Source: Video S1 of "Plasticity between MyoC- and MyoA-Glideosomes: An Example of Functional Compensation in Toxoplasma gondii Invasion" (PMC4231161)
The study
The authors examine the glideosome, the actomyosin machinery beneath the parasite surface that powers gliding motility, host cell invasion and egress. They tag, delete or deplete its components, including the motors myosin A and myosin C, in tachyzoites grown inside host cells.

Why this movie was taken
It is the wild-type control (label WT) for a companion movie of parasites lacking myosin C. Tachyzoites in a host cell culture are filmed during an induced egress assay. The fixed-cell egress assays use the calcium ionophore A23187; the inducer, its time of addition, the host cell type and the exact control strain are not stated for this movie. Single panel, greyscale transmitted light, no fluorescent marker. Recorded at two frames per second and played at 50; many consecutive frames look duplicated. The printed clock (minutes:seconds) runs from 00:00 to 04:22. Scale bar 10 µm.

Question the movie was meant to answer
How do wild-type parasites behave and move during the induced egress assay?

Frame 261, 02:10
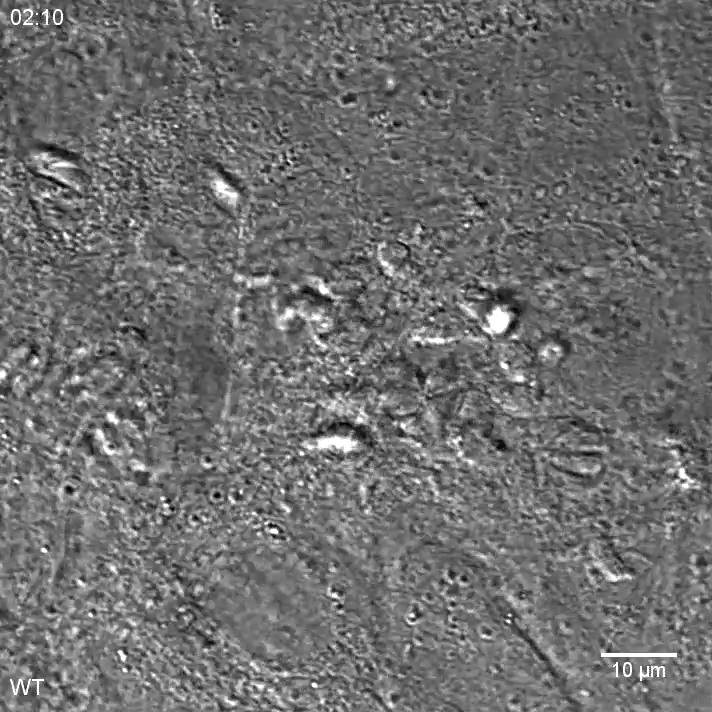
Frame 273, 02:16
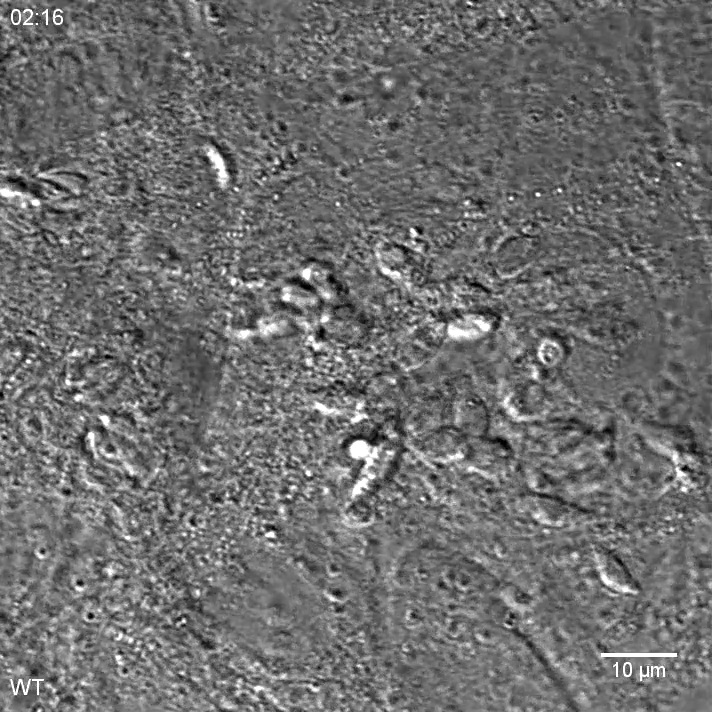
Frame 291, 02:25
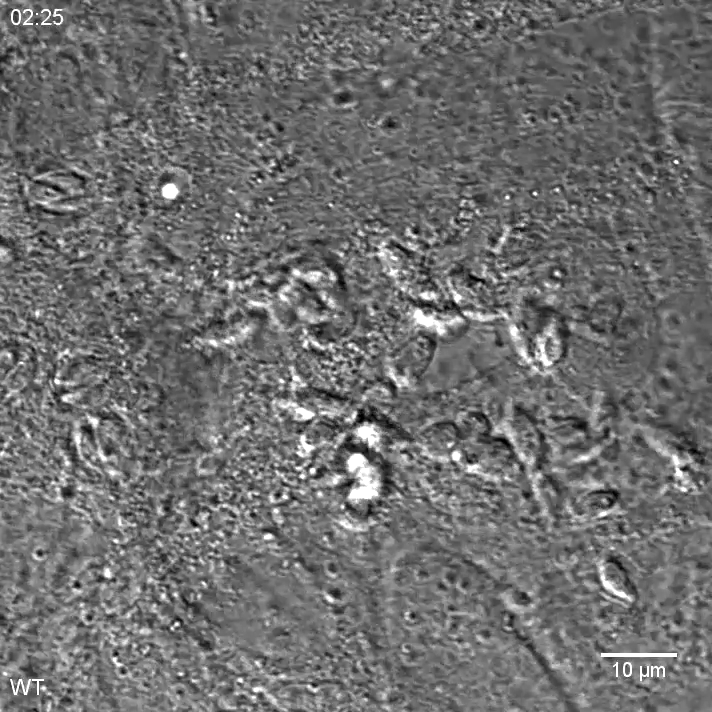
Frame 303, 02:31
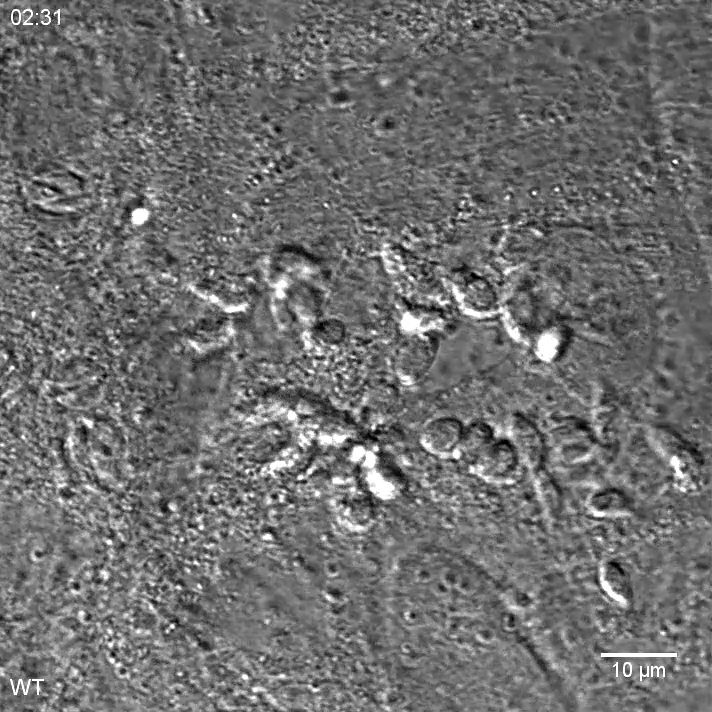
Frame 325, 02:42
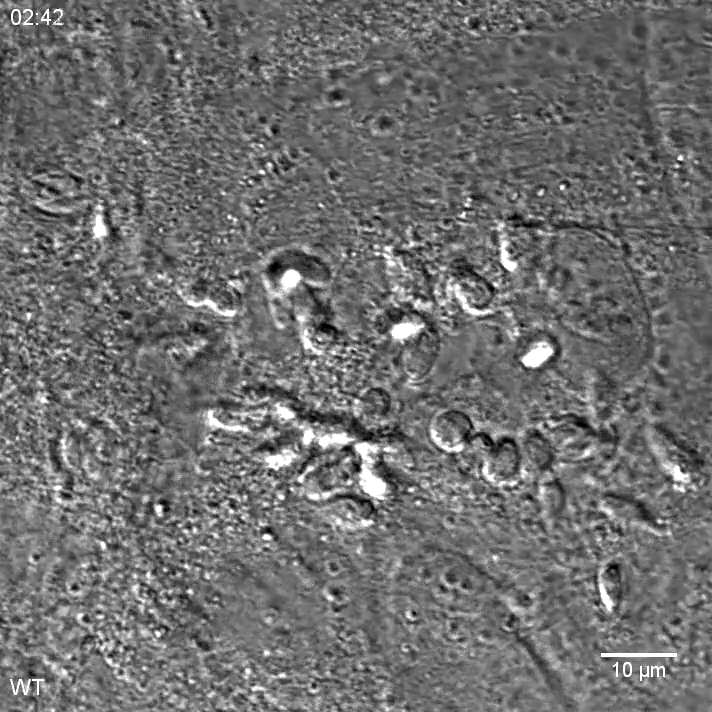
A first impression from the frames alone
Escaping parasites fan out from a point well away from the old rosette centre. Frames: the lower cluster builds up from about 02:10 and by 02:28-02:42 several bodies project side by side, like a comb, from one ridge. That point is roughly 15-20 µm from the granular centre the bigger rosette had, and close to the small vacuole beneath it. The upper cluster also gathers at the edge of its former rosette. Established: rosette parasites are joined basally at the residual body. Inference: if the residual body stayed put, it is not what holds these parasites. A shared exit portal, a collar of host cortex or a displaced residual body could anchor them, and the small vacuole may be their source. This would explain pivoting without escape.

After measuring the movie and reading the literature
Escaping parasites splay from an off-centre spot
In one film of Toxoplasma parasites chemically triggered to leave their host cell, several splay for tens of seconds from a spot about 13–18 µm from the centre of their old rosette; a shared way out or a lasting link between their ends could each explain it.

Tachyzoites in a vacuole sit in a rosette joined at their rear ends to a residual body (established). When calcium ionophore triggers egress they move and break out. The first reader saw escaping parasites splay from a point well away from the rosette centre and argued that the residual body is then not what holds them.

What could not be tested comes first. Nothing here marks the vacuole membrane, host cortex or residual body, and jumps at frames 256–266 prevent any unbroken track from rosette to fan. An opening is therefore not shown.

The displaced fan is real, in one lower cluster of one wild-type movie. An orientation measure finds the rosette centre within 1 µm of the eye estimate, then places the fan focus elsewhere in five of five time windows, frames 283–337. Corrected for drift, the separation is 12.9–17.6 µm. Drift is larger than I first stated, up to 3 µm by one reference, but too small to explain the offset. The measure's contrast is no better than in control boxes, so it gives positions, not significance. About three bodies appear near the focus in turn from the rosette side. The small vacuole shows about two bodies and the fan seven or eight, so it is not the sole source. The upper cluster is judged by eye.

A fan recurs in two of five other movies: clearly in S3, less so in S2, which lacks myosin C. S5 is too crowded; the two egress-defective movies show none in sampled frames. That is too few vacuoles to tie the fan to motility.

S3 gives a mixed answer on a common opening. One parasite clearly advances into the fan base from inside and two probably do, but one leaves by another path, the exit corner shifts, and some parasites still touch end to end outside the vacuole. I therefore lower a shared exit region to about 45% and raise lasting end-to-end links to about 30%.

The source paper uses S1 and S2 only to say that twirling is normal without myosin C. Its egress plots, including Figs 7F, 8C, 8H, S4G, S5B, S5H, S6D and Table 1, count egressed vacuoles only. That the residual body is left behind at ionophore-induced egress is already known (Periz 2017). What is left is a modest description of a lasting off-centre fan, with its cause open.

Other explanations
1. Parasite ends stay linked (basal connection, residual-body fragment or surface stickiness) and a subgroup is carried out, about 30%, raised after a check. For: end-to-end contact outside the vacuole in S3 up to f1021; a subgroup persists to the end of S1. Against: residual body reported left behind; the main-movie fan appears to build up in turn.
2. Crowding against host cytoskeleton, neighbouring cell or overlying membrane, no discrete opening, about 17%. For: the fan lies in granular host cytoplasm and the focus wanders. Against: the narrow convergence.
3. Small vacuole as sole source, about 5%. About 2 bodies against 7–8 (eye counts); streaks come from the big rosette. It may add one or two.
4. Drift, refocus or projection, about 3%. Drift of 0.6–3.0 µm against 13–18 µm.

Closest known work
Nearest: PMC5375643 (Periz 2017, opened, passages read). Under A23187 the F-actin network collapses before egress and the residual body stays intact and is left behind. Same: the residual body would not be the hub of escaping parasites. Left as new: an off-centre fan lasting tens of seconds, in 3 of 6 movies; the passages read do not describe it.
PMC6785269 (opened, passages): rosette organisation and connections; no exit geometry in the passages read.
PMC10221845 (egress review, opened, passages): membrane rupture plus motility; no common opening in the passages read.
PMC11934331 and PMC2563030 (opened, passages): no exit geometry found.
PMC6893294 (abstract opening only): junction ring and body constriction in invasion, not egress.
Older egress-imaging papers outside the open corpus were not reachable and may describe this.

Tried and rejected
Voting contrast as significance test: control boxes score as high. Bright-mass centroid as fan centre: mixed with left-hand bodies and background, 18–25 µm. Unbroken tracks from the rosette: stopped by jumps at f256–266. First drift estimate of under 1 µm: withdrawn. Strict single opening in S3: one parasite took another route. Searches for a described common exit: none in titles and openings.

